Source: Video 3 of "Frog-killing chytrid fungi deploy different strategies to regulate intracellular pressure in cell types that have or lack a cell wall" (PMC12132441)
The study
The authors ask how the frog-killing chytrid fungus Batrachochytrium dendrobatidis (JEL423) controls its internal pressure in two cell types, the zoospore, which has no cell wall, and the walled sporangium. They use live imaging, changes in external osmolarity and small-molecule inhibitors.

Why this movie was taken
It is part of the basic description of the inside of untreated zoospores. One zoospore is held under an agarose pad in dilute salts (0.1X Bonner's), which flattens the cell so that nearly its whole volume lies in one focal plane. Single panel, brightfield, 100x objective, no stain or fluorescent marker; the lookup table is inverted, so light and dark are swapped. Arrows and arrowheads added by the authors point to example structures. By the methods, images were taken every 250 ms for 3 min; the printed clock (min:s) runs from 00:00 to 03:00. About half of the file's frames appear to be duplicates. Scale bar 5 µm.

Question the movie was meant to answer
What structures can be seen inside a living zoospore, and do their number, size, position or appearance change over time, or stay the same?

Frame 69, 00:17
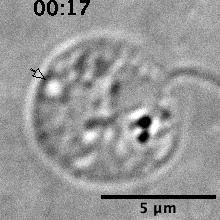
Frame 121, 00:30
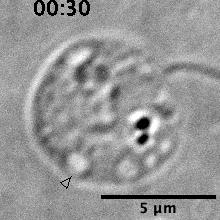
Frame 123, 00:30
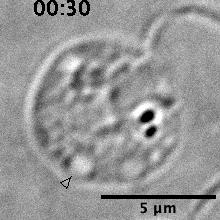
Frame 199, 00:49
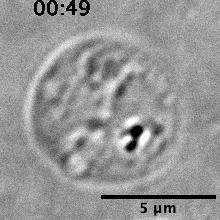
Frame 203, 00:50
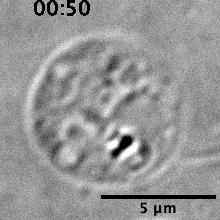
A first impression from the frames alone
Vacuole cycle is asymmetric: assembly in about 1-3 s, shrinkage over about 10 s or more. Seen: large vacuoles appear within a few seconds, often after rods, beads or rings, then shrink in place much more slowly. In many well-known protists, contractile vacuoles fill slowly and expel faster, so this timing is unusual. Inference: the slow transport step may happen in small compartments below resolution. The visible vacuole would then be their fused product, draining through a narrow pore or several short pore openings. If so, pump rate cannot be read from the growth of the large vacuole.

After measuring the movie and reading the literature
Fast-fill, slow-empty vacuoles: some, not the rule
In one flattened frog-chytrid zoospore a few water-pumping vacuoles form within seconds and shrink over ten or more, as the paper's own graph shows, but only 1 of 15 hand-checked cycles met both of the reader's times, and in another untreated cell five of five clear vacuoles emptied faster than they filled.

What could not be tested comes first: no medium dye, pore marker or volume imaging exists for these movies, so where the water goes and why is unknown. Timing is at 0.5 s and mostly from one cell.

Zoospores of Batrachochytrium dendrobatidis lack a wall and pump water with contractile vacuoles. The usual cycle is slow filling and sudden emptying. The first reader saw the reverse: assembly in 1-3 s, shrinkage over 10 s or more.

The two cited vacuoles exist. The arrowed one starts as a bent tubule at 2.5 s, is round at 7.5-8.5 s and is gone by 22 s, so assembly took 5-6 s. The inner one replaces a ring at about 57 s and is gone by 75 s, after a long plateau.

They are not the rule. Of 15 cycles checked by eye, one met both of the reader's times; of 34 automated tracks, two did. Median rise and fall were 2.5 and 5.0 s by hand (p=0.083), and 3.5 and 4.2 s automatically (p=0.59). Against my reading, fall was longer in 10 of 15 and at least double in 8, so a moderate asymmetry in this cell remains possible; window limits may have shortened some rises. The automated method recovered fast-rise, symmetric and slow-rise vacuoles added artificially.

Other cells disagree with one another. In the untreated bafilomycin control, 5 of 5 clear vacuoles emptied faster than they filled (rise 3.5-21 s, fall 1.5-3.0 s). In the membrane-stained cell, 2 of 2 arrowed vacuoles shrank for longer than they grew, but growth took about 15 s. The zero-sorbitol panel was too granular to count; its tracks lean weakly the reader's way (14 of 21, p=0.47).

One part stands: in 9 of 9 falls, a line or curve fitted the decline better than steps. This covers the decline down to 0.21-0.48 square microns; the final disappearance, often about 1 s, was not tested.

The paper already plots this. Figure 2A is the same cell; its orange trace is the arrowed vacuole, rising in about 3 s and falling over about 15 s, beside symmetric and slow-rising traces. The text nonetheless says the organelles 'grow over time and then rapidly disappear', and the published version warns that confinement may alter dynamics. Tubule-fed rounding in T. cruzi and incomplete emptying in a Dictyostelium mutant are related.

The rule is a selection from a variable cycle already in a figure. Hidden slow compartments are not required: tubules and rings are visible before many vacuoles round up. A medium dye would show whether slow shrinkage is expulsion at all.

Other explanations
None of the mechanisms below was tested: no medium dye, no pore marker, no volume imaging.

1. A real but moderate (about two-fold) asymmetry in this cell (about 25%). For: 10/15, medians 2.5 v 5.0 s, and Video 4. Against: p=0.083, automated p=0.59, onsets possibly truncated.

For the slow-falling subset only:
2. Draining through a persistent narrow pore (about 15%). For: gradual decline in 9/9 falls; 0.27 cubic microns over 12 s needs about 9 nm radius at an assumed 100 Pa. Against: no pore seen.
3. Several short pore openings (about 5%). Against: a step fit was never the best in 9/9. Steps below the scatter (0.02-0.06 square microns) or in the untested last second remain possible.
4. Water returning to the cytoplasm or into tubules, not expelled (about 15%). For: assumed 10 microns/s and 50 mOsm gives 1.8e-20 cubic metres/s against 2.2e-20 needed. Not separable from rival 2 here.
5. Drift out of focus (about 10% for individual cycles). Against: flattened cell, asynchronous neighbours, steady overall sharpness; membrane rings shrink gradually in Video 4.
6. Threshold effects. They shorten long phases in both directions (12 s read as 7.5-8 s) and may create the abrupt ends.

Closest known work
Nearest: PMC12132441 (opened), the source. Fig 2A plots the cited arrowed vacuole with fast rise and slow fall. What is left as new is only the counts (1/15, 2/34), the smooth early fall in 9/9, and the opposite timing in one control cell.

PMC12818911 (passages opened): published version, same statement plus confinement caveat.

PMC7262877 (passages opened; Dictyostelium copine A): cpnA knockout vacuoles persist longer and sometimes refill before complete emptying. Same: incomplete or gradual emptying. Differs: mutant, different organism; no rise/fall comparison in the passages read.

PMC11287019 (passages opened; T. cruzi): tubule-fed vacuole becomes round, then discharges through a proposed pore with rapid systole. Same: tubule-fed rounding. Differs: electron microscopy, rapid discharge.

PMC3315810 (Rab8a, kiss-and-run discharge in Dictyostelium): could not be opened, not compared. Searches in checks found no paper on slow emptying in chytrid zoospores; the open collection is incomplete.

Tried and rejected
First bulk tracker (391 tracks): dominated by static texture, not used. Tracking-free skew: about 0 in the main movie; weakly positive in 0 nM bafilomycin (+0.085 at 0.5 s, interval 0.020 to 0.161), nominally against the tracked result there; uncalibrated and affected by moving granules, so given little weight. A check returned nothing and was rewritten as a check. Automated tracks include false ones in granular cells: 6 'cycles' at 100 mM sorbitol, where the paper finds almost none, and many at 0 mM; none at 50 nM bafilomycin. Stepwise shrinkage: never the best fit in 9/9, last second untested. An earlier draft of this report said that emptying speed differs several-fold between cells; like-for-like medians are 4.2 and 2.5 s, under two-fold and one cell each, so that claim is withdrawn.

